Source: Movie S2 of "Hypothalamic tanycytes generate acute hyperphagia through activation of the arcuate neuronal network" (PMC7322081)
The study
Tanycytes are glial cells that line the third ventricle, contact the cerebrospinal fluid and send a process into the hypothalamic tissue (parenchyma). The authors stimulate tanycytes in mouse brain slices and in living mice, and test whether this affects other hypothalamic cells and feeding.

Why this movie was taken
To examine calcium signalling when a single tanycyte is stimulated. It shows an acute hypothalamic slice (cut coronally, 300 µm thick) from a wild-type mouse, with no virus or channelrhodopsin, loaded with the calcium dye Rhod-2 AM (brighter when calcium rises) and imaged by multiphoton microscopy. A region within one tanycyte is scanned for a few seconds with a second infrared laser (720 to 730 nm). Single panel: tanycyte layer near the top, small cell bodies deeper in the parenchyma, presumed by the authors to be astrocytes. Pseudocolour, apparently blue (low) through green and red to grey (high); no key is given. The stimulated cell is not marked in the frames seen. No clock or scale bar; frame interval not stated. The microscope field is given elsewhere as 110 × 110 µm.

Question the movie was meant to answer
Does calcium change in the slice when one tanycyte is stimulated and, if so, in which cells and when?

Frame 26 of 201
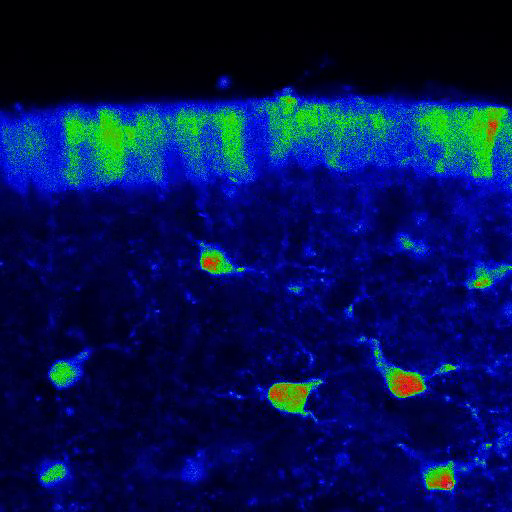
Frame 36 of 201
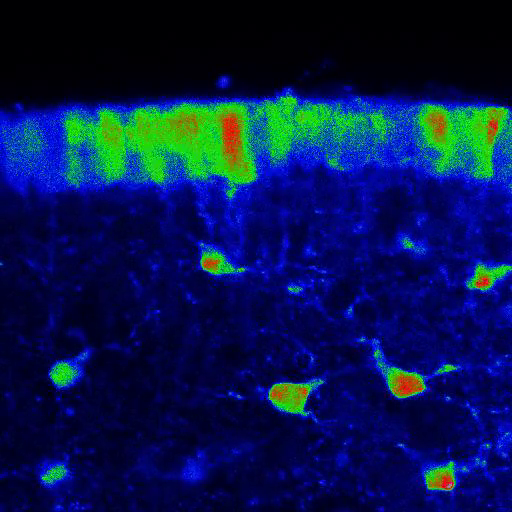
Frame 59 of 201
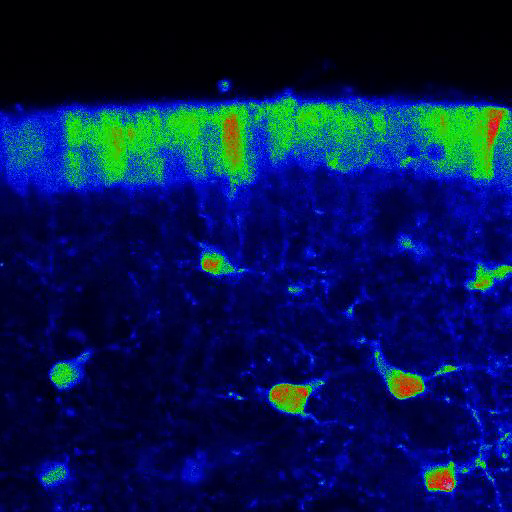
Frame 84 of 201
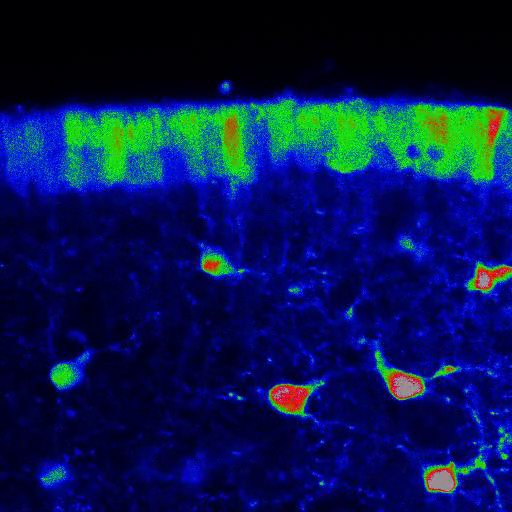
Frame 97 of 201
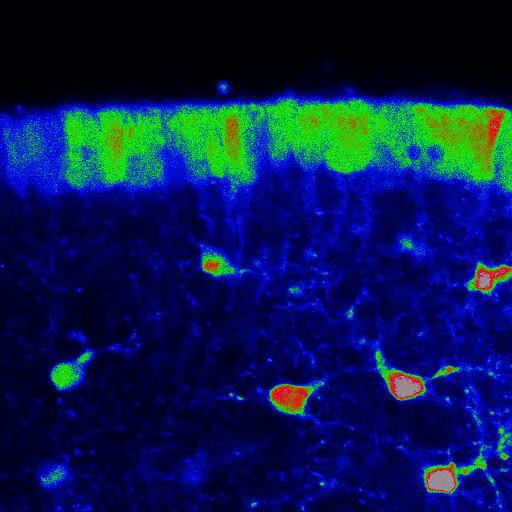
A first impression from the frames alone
The tanycyte that fires before the wave appears to be the one that opens the second episode. Seen: the apical focus that brightens at frames 27-29 and is still raised at frames 35-36 lies at the same place in the layer as the focus that brightens from frame 81 (clear at frames 84-86) and from which neighbours are recruited by frame 92. The notes treated the first as an isolated spontaneous event and considered the second as possible feedback from astrocytes. Inference: this cell may be intrinsically excitable and act as a local initiator. It fires alone the first time and recruits neighbours the second time, perhaps because the first wave, higher resting calcium or released transmitter made them more responsive. This weakens the evidence that astrocytes signalled back to the layer. A second unmarked stimulus, or a site sensitised by dye or light, could also explain it.

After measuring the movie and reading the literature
Early-firing tanycyte joins second wave, does not start it
In one brain-slice movie, a lining cell that flashed by itself before the laser-evoked calcium wave flashed again in a later wave, but a dimmer neighbour lit up one frame before it, so in the imaged plane the first cell joined the later wave and did not start it.

The first reader noticed that one tanycyte near the right edge lights up before the evoked wave and that the second episode seems to begin there, and suggested a local initiator cell. No laser log, out-of-plane data, long baseline or drug test is available, so cause is untested. What can be tested is the order of cells in one secondary wave in one movie.

The first half is real. Cell A steps up within one frame at frame 27 while its neighbours stay flat. The tanycyte marked as stimulated in Fig. S1 begins to rise at frame 31. A is not unique: counting it, 4 solo events at 3 sites precede the stimulus. A stray laser strike on A is not excluded, but the stimulated cells in S2 and S3 ramp over several frames.

The second half fails, in 1 of 1 episode. The second wave first appears in frame 80 in a dim cell, N, about 38 px left of A; A follows in frame 81. Half-rise times are 79.95 and 80.99. The order holds in 25 of 25 ROI shifts, in raw channels, in apical parts alone and in 3 of 3 bands of matched baseline brightness. The eye is drawn to A because it starts brighter and turns red, while N only turns green. The arrow in Fig. S1 also sits over A, about one cell off by this measure.

Some results limit this. One spot in A is marginally above noise at frame 80 (4.1 against a quiet maximum of 3.8 sd). Another neighbour, C, had risen at frames 66-72. The plane cannot show what happens above or below.

Nor is astrocyte feedback weakened as claimed. Three deep presumed astrocytes ramp from frames 72-76 and jump at about frame 79; the one nearest A rises after A. Allowing for raster order (inferred), the jump is roughly simultaneous with N, so feedback and common drive cannot be separated.

A solo event followed by opening of a later wave was found in 0 of 2 other movies. S3 has late secondary episodes, but its 3 opening sites showed no pre-stimulus step above 2.3 sd; S1 has none.

The paper already reports the secondary wave as spontaneous and shows A lit in the 0 s panel without comment. Evoked tanycyte waves are known, as are spontaneous local events in zebrafish radial glia. What remains is a one-cell correction to where one wave began and a weak hint of a more active patch. Interest is low.

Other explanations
(1) A is an intrinsically excitable local initiator. For: fires at 27 and 81; Fig. S1's arrow at 85 s points at it. Against: N leads in 1 of 1 episode in every variant; A makes no >4 sd step in the primary wave or at the later right-edge episode (frames 136-139). About 0.05. 
(2) Unmarked laser strike on A at frame 27. For: one-frame rise, four frames before the stimulated cell; no log. Against: the two stimulated cells with traces (S2, S3) ramp over 4-5 frames; Fig. S1 marks one stimulated cell; 3 other solo events at 2 sites occur earlier. About 0.15. 
(3) Second unmarked strike at frame 80. Against: rise begins in one cell but deep astrocytes are already rising, and the authors call it spontaneous. About 0.03. 
(4) Astrocyte feedback or common drive. For: 3 deep cells ramp from frames 72-76 and jump about 0.7 frame before N as displayed. Against: if the raster runs top to bottom (inferred), deep rows are sampled about half a frame later and the lead nearly vanishes; the field-edge astrocyte nearest A rises after A. Open, about 0.35 as a contributor. 
(5) Display, drift or focus artefact. Against: brightness-matched and raw-channel tests agree; the stimulated tanycyte and the x 300-325 strip show no step at frames 79-81. Slow focal change does exist. Below 0.03.

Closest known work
Nearest: PMC7322081, the source (opened). Same: this movie, secondary wave reported as spontaneous and arrowed at A. Different: it does not mention the solo event at frame 27 and places the start one cell to the right of the first measured rise. Nothing else is left as new. 
PMC5363357 (passages opened): tanycyte Ca2+ waves between neighbours, ATP and P2Y1 dependent, evoked by puffs; no spontaneous initiator in those passages. 
PMC5681271 (passages opened): amino-acid-evoked waves and ATP release; evoked only. 
PMC8706707 (passages opened): zebrafish cerebellar radial glia with spontaneous local events and waves; gap-junction block stops waves but not local events. Same kind of behaviour, other cell type and species. 
PMC6476911 (searched inside): no match. PMC6275304: seen in search only.

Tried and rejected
Same pattern in S1 and S3: none. Was the frame-8 event cell A? Centroid 13 px away, 539 of 1251 px overlap, so probably an overlapping neighbour. Map correlation of the second rise with A (0.53, 0.60) versus the frame-8 map (0.47, 0.52) does not separate them. Colour-scale bias as the cause of N's lead: rejected by raw channels and brightness matching. Apical-only onset, the region the reader named: N still first. The call-14 z of 8 for A at frame 80 came from too short a baseline (sd 0.28); with step sd 0.75-1.1 it is not significant. Searches for spontaneous tanycyte activity or repeated initiators found no direct report, in a limited open-access search.

